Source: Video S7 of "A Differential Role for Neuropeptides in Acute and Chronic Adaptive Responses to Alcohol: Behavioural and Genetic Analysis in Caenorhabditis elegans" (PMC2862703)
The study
The authors expose adult C. elegans to ethanol, either during a test or for hours beforehand, and examine locomotion in a 'food race', in which worms crawl across an agar plate towards a distant spot of bacteria. They compare wild-type worms with mutants.

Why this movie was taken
It is one of a set of example recordings covering genotypes and ethanol treatments. It shows an egl-3(ok979) mutant; egl-3 encodes a proprotein convertase needed to process most neuropeptides. The worm was kept on about 250 mM ethanol for 6 h, washed, and filmed on an ethanol-free food race plate ('withdrawn'), 5 min after being placed there. Single panel, grey-scale transmitted light through a dissecting microscope; no fluorescent marker, so the worm appears dark on pale agar. The methods state 30 s recordings of up to 150 frames (this file has 150, so about 0.2 s per frame), played at 2x speed. No printed clock or scale bar. The small specks are not identified.

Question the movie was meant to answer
How does an egl-3 mutant move, bend and change direction after removal from prolonged ethanol exposure?

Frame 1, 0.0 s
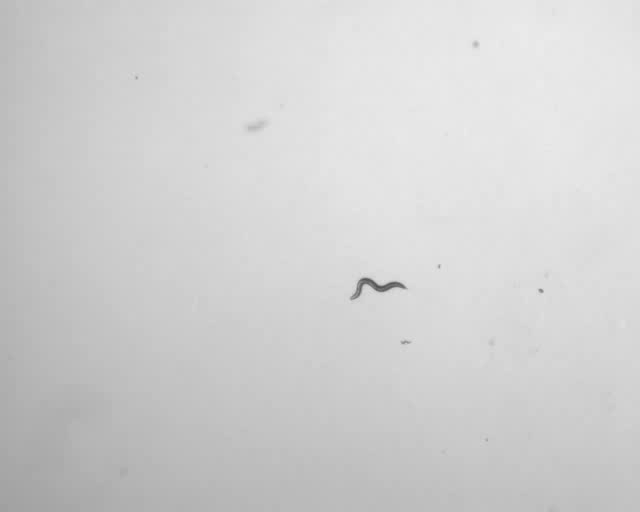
The system is one adult *C. elegans* whose crawling depends on a small motor circuit. In other work, cholinergic motor neurons excite body-wall muscle on one side while GABAergic neurons relax the opposite side. Stretch feedback helps pass each bend along the body, and head and command interneurons choose between forward runs, reversals and turns. Neuropeptides released from dense-core vesicles tune this circuit. Without EGL-3, most of their precursors are not cut into active peptides, although fast transmission by acetylcholine and GABA remains. After six hours in ethanol, a nervous system may have adapted to the drug, so removing it can leave locomotion unbalanced. The test is whether that imbalance, or recovery from it, appears when peptide signalling is largely missing.

Five minutes into withdrawal, the worm holds alternating dorsal and ventral bends along its body, so its muscles are neither limp nor uniformly contracted. The bend nearest the blunter end, probably the head, is deep, while those toward the finer, probable tail end are shallower. This uneven posture could reflect a steering head bend or altered bending in the mutant. One frame cannot show whether the wave is travelling, or in which direction, and there is no wild-type or untreated worm here for comparison.

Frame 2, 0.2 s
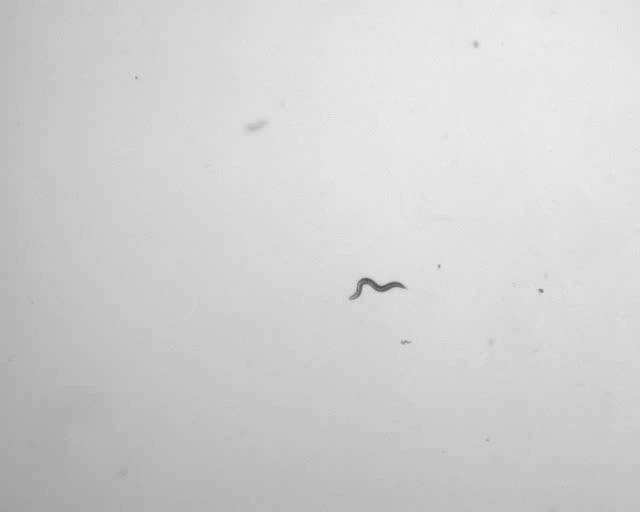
The worm is probably already creeping forward along its own track, rather than only bending its head. Over 0.2 s the blunt tip, midbody and finer end all shift toward the blunt end by only about one hundredth of a body length, the tip a little more as it angles away from the line of the neck. The bends themselves stay nearly in place on the agar, as they should when a crawling body slides through its own curve.

A shift shared by the rear half argues against head and neck muscles acting alone, although other work shows head motor neurons can drive the head partly independently of the body. It modestly supports calling the blunter end the head. The step is small, and one interval cannot reveal a speed or an effect of withdrawal or of missing peptides.

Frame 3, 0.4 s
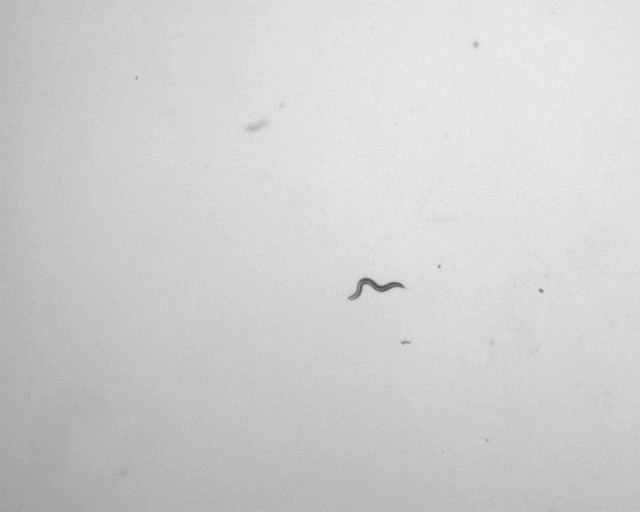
The worm keeps creeping head-first: front, middle and rear each slide on by about another hundredth of a body length, while the blunt tip lies at a slightly sharper angle to the neck. A second equal step along the whole body makes real crawling likelier than a head movement alone.

The deep bend behind the neck and the shallower midbody bends stay almost fixed on the agar, so motor neurons are probably shifting the active muscle tailward as the body advances. No reversal is visible. Little ground has been covered, but the opening frames may lie closer together in real time than their labels say, so this need not be a slow start or a pause. Withdrawal and the lack of EGL-3 cannot be separated as causes.

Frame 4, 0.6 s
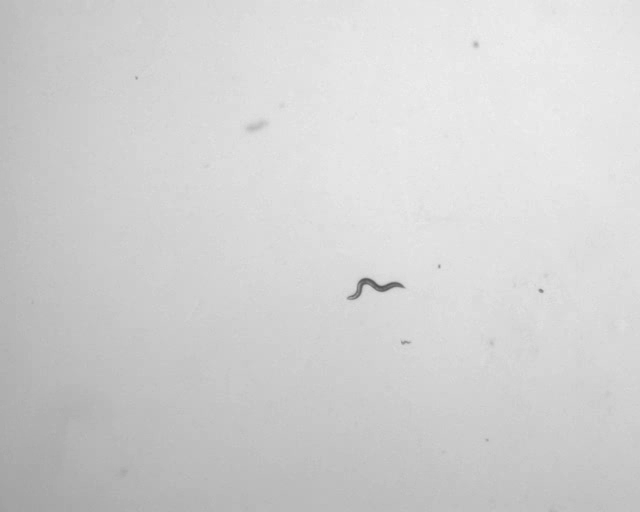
The worm is creeping forward, and the head is adding a bend as it goes. The blunt tip again extends by one or two hundredths of a body length and curls further from the line of the neck, while the midbody and fine end slide a similar distance toward the head. The bends between them hold their places on the agar. The whole body advancing around fixed bends is what sliding along its own track should show, and since 0.0 s the rear has moved nearly as far as the front.

Motor neurons are therefore probably passing each bend tailward along the body at about the rate the worm advances, with head muscles supplying the next bend. Fast acetylcholine and GABA signalling could probably support this without most mature neuropeptides. The distance is short, but the first frames may be more closely spaced than their labels, so no pace can yet be assigned to withdrawal or to the loss of EGL-3.

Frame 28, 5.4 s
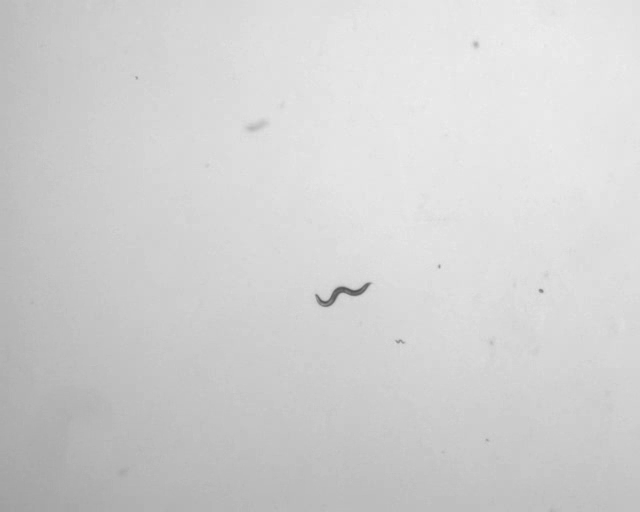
The worm is crawling forward, which confirms which end is the head. It has advanced head-first by about half a body length in 4.8 s, without a pause or reversal. Its posture again runs from a deep front bend to shallower rear ones, and the rear bend now lies close to where the head was curving at 0.6 s. The head has meanwhile gone through about one and a quarter undulations, each bend relayed tailward by motor neurons as the body slid through it. Since 4.8 s the head has curled into its next bend and the tail has drawn forward, with the middle bends fixed on the agar.

The fast-transmitting circuit can thus still coordinate a forward wave in withdrawal with little mature neuropeptide. About 0.1 body length per second is slow beside typical untreated wild type in other work, and *egl-3* mutants are described as sluggish (PMC3642046), so withdrawal and genotype remain confounded. The tiny wavy object nearby has also shifted and changed shape, so it is probably a larva.

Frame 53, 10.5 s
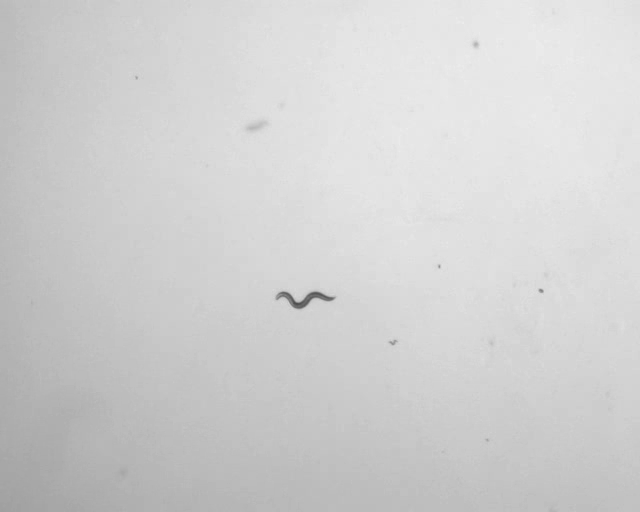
The worm is sustaining its forward run: in 5.1 s it has gone head-first by a little over half a body length. The front bend it held at 5.4 s has passed to the rear, because the tail region now curves shallowly close to that bend's old place on the agar. A newer bend to the same side already follows it, so the head has completed about 1.4 undulations, roughly 0.27 per second. In the last 0.6 s the head has curled from one side towards the other while the midbody bend stayed put and the tail drew forward, so the body is gripping the agar with little slip.

The mean pace is again near 0.1 body length per second and the advance is continuous, so pauses do not explain the slowness. The run has straightened slightly, with no reversal. Fast transmission is evidently maintaining rhythm and direction, but withdrawal and missing neuropeptides both remain possible causes of the slow pace.

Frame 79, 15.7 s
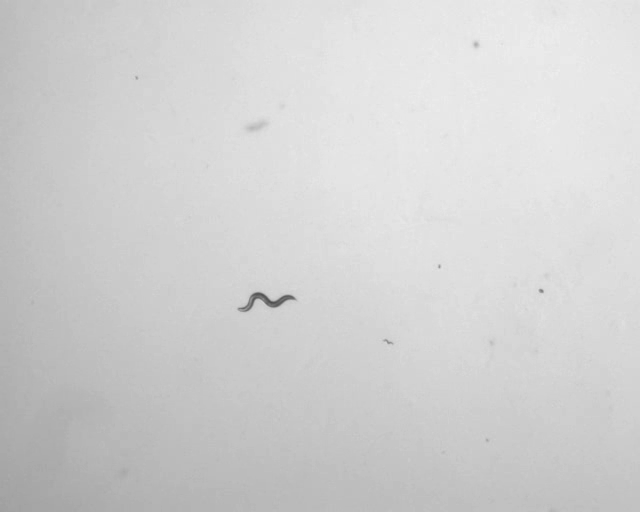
The worm is still on the same forward run, with a heading almost unchanged after a third head-first advance of just over half a body length. The rear bend now lies near where the front bend was at 10.5 s. The head has gone through about 1.4 more undulations, keeping close to 0.27 per second, against a main forward-crawling rate of about 0.47 per second in wild type elsewhere (PMC7986531).

From 15.1 to 15.7 s the head swings into its next bend and the tail draws forward around midbody bends that hold their places on the agar. The steps alternate between large and small, but they do so throughout because the frames are unevenly spaced in time, so they do not show a lull in wave relay.

This steady heading would fit a withdrawal imbalance that needs mature neuropeptides, but one worm leaves that a guess. A withdrawn wild-type worm in a companion recording curls until its body touches itself, which this worm has not done. The slowness could come from loss of EGL-3, withdrawal or both. The small neighbour has moved and changed shape again, strengthening its reading as a larva.

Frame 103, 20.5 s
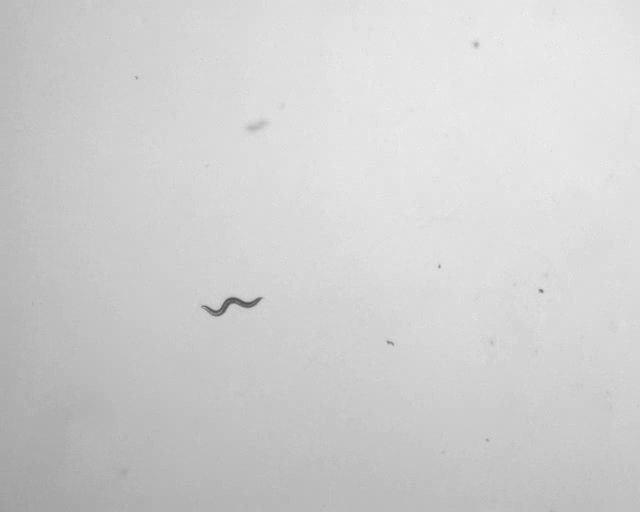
The worm keeps the same forward run at nearly the same mean pace, with no stop or reversal. In 4.8 s both ends have advanced by about half a body length, over roughly 1.3 more undulations. From 19.9 to 20.5 s the head continues its next bend while the tail draws forward, so the rhythm that began the run is still being relayed steadily along the whole body.

The rear bend lies near where the head was curling at 15.7 s but is shallower than the bend now behind the head. Bends flatten as they pass tailward, and the rear body runs about half a body width off the front's track, which refines the earlier picture of sliding along its own track. Weaker rear muscle drive could cause this, but bending is also largest near the head in other work (PMC8560089), and untreated wild-type and *egl-3* worms in companion recordings flatten rearward too, so it is not evidence for a withdrawal or *egl-3* effect.

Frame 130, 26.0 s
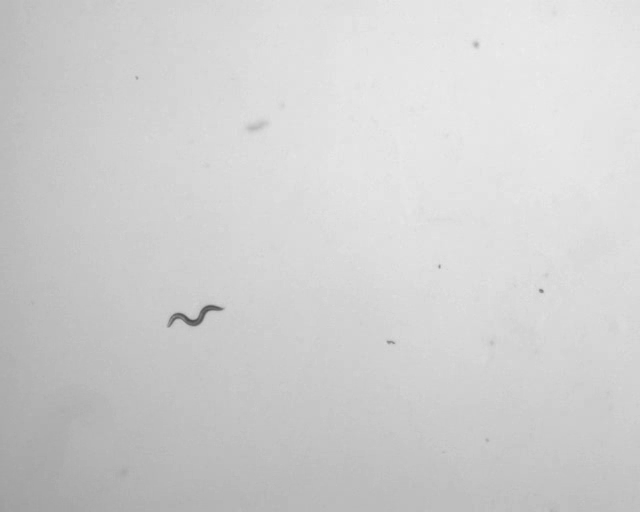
The worm is still running forward, so the slow pace has lasted nearly the whole recording. Both ends have advanced by a little over half a body length in 5.5 s, again near 0.1 body length per second, with no reversal or sharp turn.

The front bend now curves to the opposite side from the one at 20.5 s, after about one and a half undulations, so the rhythm is unchanged at about 0.27 per second. The rear bend no longer matches the old track well, because bends flatten and also slip backward on the agar by roughly a tenth of a body length while passing along the body. That loses only a modest part of each wave's thrust, so slow cycling rather than poor grip limits the pace. In the last 0.6 s head and tail advance together around the midbody bends.

The path, averaged over whole undulations, has veered by about 10 degrees toward the side the head now bends to, so the worm is steering gently, probably by bending its head slightly more to one side. Forward rhythm clearly persists with little mature neuropeptide, but one worm cannot show whether withdrawal adds to the slowness.

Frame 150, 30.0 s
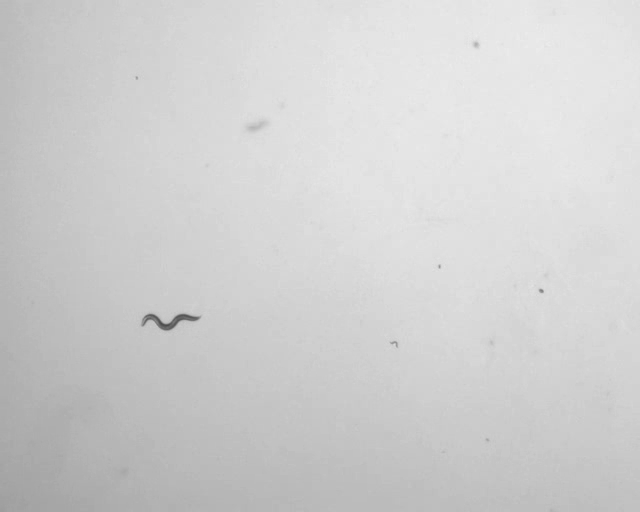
The worm ends the recording still running forward, completing about one more undulation. In 4.0 s both ends move headward by about 0.4 body length, again near 0.1 body length per second. The front bend of 26.0 s has become a rear-body bend at nearly the same place on the agar, and the head again curls to the same side. Any backward slip therefore looks small here, and slow cycling, near 0.25 per second, remains the better explanation for the slow pace.

The opposite bend has flattened in the rear, as before. The tail has swung into line behind the head, so the tilt at 26.0 s did not begin a sharp turn. From 29.4 s the head curls and the tail draws forward around fixed midbody bends.

Five minutes into withdrawal, then, the motor circuit sustains coordinated forward crawling with little mature neuropeptide, with no reversal in the frames seen. Whether EGL-3 loss or withdrawal makes it slow needs untreated mutants and withdrawn wild-type worms.

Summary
A crawling worm's head muscles start each bend, and motor neurons relay it tailward while the opposite side relaxes. In other work, acetylcholine and GABA drive this rhythm and neuropeptides tune it. Here, in an *egl-3* mutant, most peptide precursors should stay unprocessed. The whole body was already sliding head-first in the first 0.6 s, and the run continued without a reversal or stop to 30.0 s. The worm covered about half a body length in each interval of roughly 5 s, near 0.1 body length per second. It made about eight undulations at a nearly constant 0.27 per second, each bend taking about 4.7 s to pass along most of the body. Bends slipped backward on the agar by only about a tenth of a body length as they passed, so grip was good. Rear bends were shallower than front ones throughout. The large and small steps between successive frames reflect uneven frame spacing, which also appears in the untreated *egl-3* recording.

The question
The movie shows that this withdrawn *egl-3* worm crawls head-first in a coordinated way, with deep front bends and shallower rear bends (0.0, 10.5, 20.5 and 30.0 s). Its path is almost straight over about three body lengths, with one gentle veer of about 10 degrees by 26.0 s. No frame shows a reversal or sharp turn, or the body touching itself. Companion recordings, one worm each, look different: a withdrawn wild-type worm and a withdrawn *egl-3* worm carrying a rescuing *egl-3* copy both curl until the body touches itself, in roughly a quarter and a third of frames. An untreated *egl-3* worm reverses and turns deeply. The missing coils fit the idea that withdrawal behaviour needs EGL-3-processed peptides, but single worms over 30 s cannot establish that. The pace and rhythm are slow beside wild type elsewhere (about 0.47 undulations per second, PMC7986531). The movie alone cannot say whether ethanol history, withdrawal or lost EGL-3 causes that.

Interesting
First, the rear body flattens its bends and cuts corners: curvature falls by more than a third from front to rear, and the rear runs about half a body width off the front's track. Untreated wild-type and *egl-3* worms in companion recordings flatten similarly, so normal wave decay is likelier than a withdrawal effect. Measuring curvature in many worms of each kind would test it.

Second, loss of EGL-3 alone may not explain this worm's pace. If the frames are spaced alike, the untreated *egl-3* worm undulates at about 0.4 per second and covers about 0.12–0.15 body length per second when running forward. Prolonged ethanol or its removal may therefore add slowness, or individuals may simply differ. *egl-3* mutants are described as sluggish (PMC3642046). My confidence is low; tracking many treated and untreated mutants would test it.

Third, the probable larva nearby crawls with travelling bends for about 16 s, covering more than its own length. It then moves back, curls up tightly near 22–24 s, and straightens as it moves further back. It may be changing direction, or a hatchling carried over from an egg-retaining mother, since *egl-3* mutants retain eggs (PMC3642046). Its identity is fairly likely, its origin a guess. Higher magnification and checking washed adults for internal hatching would help.

